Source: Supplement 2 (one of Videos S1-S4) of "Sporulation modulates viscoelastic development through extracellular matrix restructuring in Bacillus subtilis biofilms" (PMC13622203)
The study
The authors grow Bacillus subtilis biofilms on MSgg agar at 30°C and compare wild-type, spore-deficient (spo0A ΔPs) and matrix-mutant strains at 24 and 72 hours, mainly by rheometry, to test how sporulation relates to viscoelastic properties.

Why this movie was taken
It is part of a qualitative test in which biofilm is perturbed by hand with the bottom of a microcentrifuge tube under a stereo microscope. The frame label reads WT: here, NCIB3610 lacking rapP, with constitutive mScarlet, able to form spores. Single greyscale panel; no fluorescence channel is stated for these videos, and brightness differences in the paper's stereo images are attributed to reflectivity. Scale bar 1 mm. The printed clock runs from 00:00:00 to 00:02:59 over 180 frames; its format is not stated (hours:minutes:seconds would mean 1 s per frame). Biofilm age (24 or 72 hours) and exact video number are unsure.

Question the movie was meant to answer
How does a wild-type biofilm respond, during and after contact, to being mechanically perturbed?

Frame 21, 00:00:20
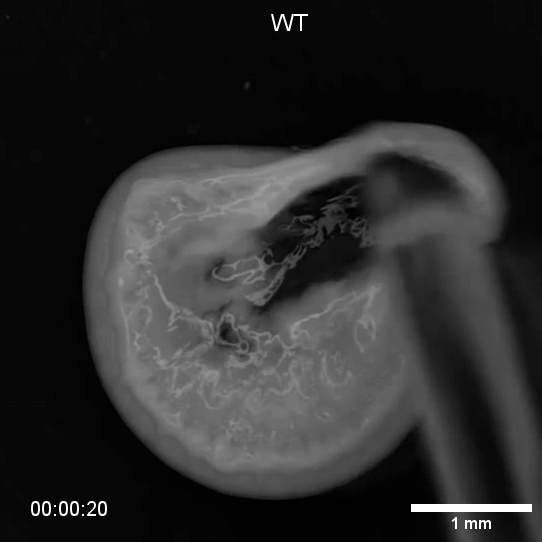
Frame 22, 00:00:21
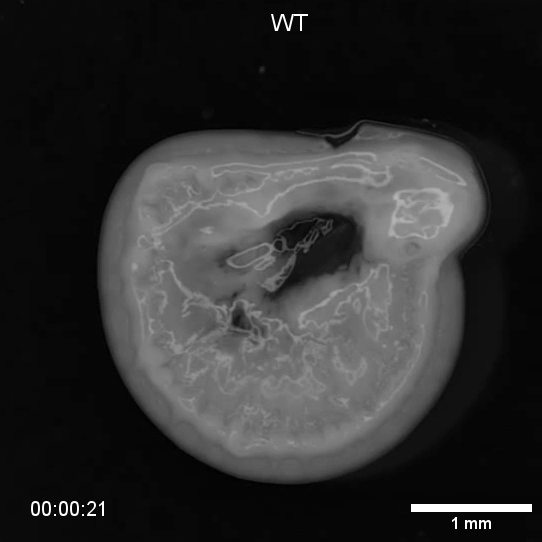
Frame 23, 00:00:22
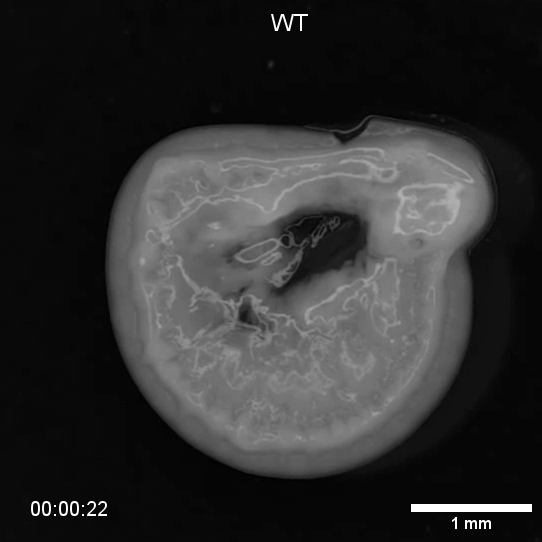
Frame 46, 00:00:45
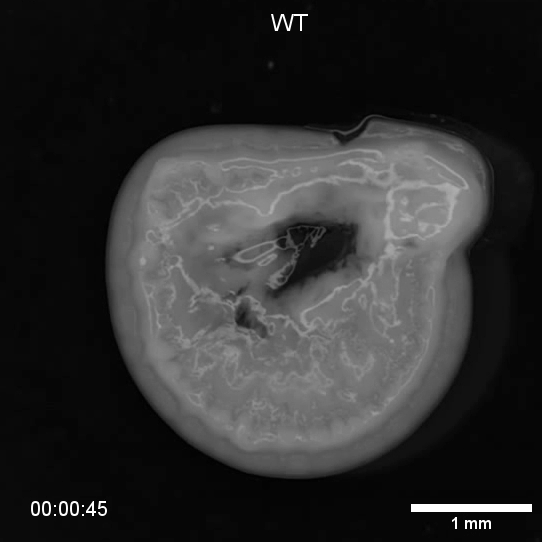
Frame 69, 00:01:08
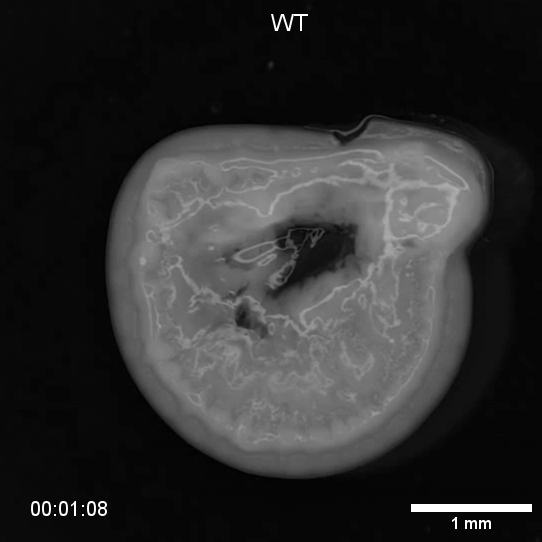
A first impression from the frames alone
The two faces of the lobe stop moving at different times, so late creep may be spreading rather than pull-back. Measured in the notes: the outer edge retreats up to about 0.04 mm, nearly all in about seven clock units. The trench-side face moves 0.05-0.1 mm inward and tails off over about twenty. With the outer edge already stopped, continued inward motion of the inner face means the lobe widens in projection. Inference: the early phase may be elastic retraction and the later one a slump of the displaced mass that halts at a yield stress, so a single recovery time would mix two processes.

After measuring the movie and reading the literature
Scraped biofilm's outer edge settles before its wound
In one film of a scraped wild-type Bacillus subtilis biofilm, the outer edge of the pushed-out lobe stops pulling back within about 7 to 14 seconds while the wound-side wall keeps creeping for 30 seconds or more; whether that late creep is slow recoil or partial slumping cannot be settled without height data.

First, what could not be tested: no movie gives lobe height, which is the measurement that would separate slump from recoil. Only one wild-type colony was filmed, and 0 of 3 mutant movies repeat the pattern.

When the tube is dragged through this biofilm it opens a hole and pushes a lobe outward; after release the lobe pulls back. The first reader saw that its two faces do not stop together. That is right. After correcting a stage jump between frames 22 and 23, the outer edge retreats about 40 um on two of four lines and is 90% done by frames 29-36. The wound-side face moves about 130 um on three of three rows and is 90% done only by frames 53-60. The clock is seconds. The lobe widens from 966 to about 1050 um.

The proposed reading, fast elastic pull-back followed by slump, is only partly supported. Late motion is indeed nearly all widening. But 39-54% of the widening has happened by frame 30, while the outer edge still moves; the timing grades smoothly across the lobe; and the N and S walls, which carry no piled lobe, share the slow tail. The outer edge never spreads outward. Most of its recoil, 0.2-0.3 mm, falls between frames 21 and 22, so the frames called 'early elastic' are already late in the recovery.

Several measurements go the other way. The inner face flattens, its 50-to-100 grey-level width nearly doubling at y=245, and its foot advances further than its top at y=230. Projected area is inconclusive: the lobe outline changes by less than 1%, a rectangle grows 2.7%, an affine fit gives +5.5%, and an unmoved control drifts 1.3%. North of the hole, tissue farther from the wound is slower, not faster, so the picture of a held rim settling first fits only the east lobe.

I favour broad-spectrum viscoelastic recoil with the east rim held to the agar (about 55%, inference), with slump at about 25% and fluid drainage at about 12%. The practical warning survives: one recovery time is inadequate, since the inner face needs a stretched or two-time fit. The authors' rheometry already needs several relaxation modes, although far shorter ones.

Delta-Ps and Delta-pgsB barely move and Delta-epsA-O flows. The paper says only that wild type recoils more. I found no published spatial map of such recoil, but position-dependent recoil of a gel is expected mechanics. Low interest.

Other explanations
1. Gravity slump ending at a yield stress (first reader's reading), alone or as a large part of the late phase: about 25%. For: late motion is nearly all widening, the face flattens and its foot advances, some area measures grow, glare thickens at the seam. Against: the unpiled N and S walls share the slow tail, widening starts immediately, the outer edge never spreads. Note the N rim patch also grows 5.7% without a pile, which favours decompression over slump.
2. Capillary or fluid-film drainage: about 12%. For: a thin bright line stays beyond the retreated edge; the hole closes from several sides, area below grey 60 falling 0.345 to 0.260 mm2. Against: no measurement of film motion.
3. Rigid translation with one shared time course: excluded here; displacement falls from about 90-105 um at the inner face to about 40 um at the outer edge.
4. Drift, focus or glare artefact: under 5%; most control patches are still and both edges are intensity thresholds, not glare lines.

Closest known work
Nearest, opened: PMC13622203 (source): same movie, qualitative recoil, multimode relaxation of the same strain. Left as new: only the position dependence and time courses of the recoil, in one colony.
PMC7555405 (opened at keywords): interfacial rheology of B. subtilis, viscoelasticity lost without EPS; no recoil imaging found in the passages read.
PMC8352988 (opened at keywords): biofilm simulations with an 18 min relaxation time; elastic plus slow viscous response, but in flow and far slower.
PMC7823598 (abstract only): B. subtilis biofilm-agar interface and anchoring. PMC11653398 (abstract only): shear and compression of colonies on agar.
Searches in checks gave no spatial map of recoil in a scraped colony; the search covers titles and abstracts only.

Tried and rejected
Phase correlation locked onto the static pattern; replaced by patch matching. A first frame-21 registration used a badly correlated patch and was redone from two agreeing patches. Affine fits and advected areas disagree between sub-regions, so constant area is no longer claimed. My earlier statement that the inner face hardly flattens was wrong on the a check profiles and is withdrawn. Lobe brightness was flat and says nothing on height. One N-outline patch jumped and was discarded as glare; another glare patch reversed direction.

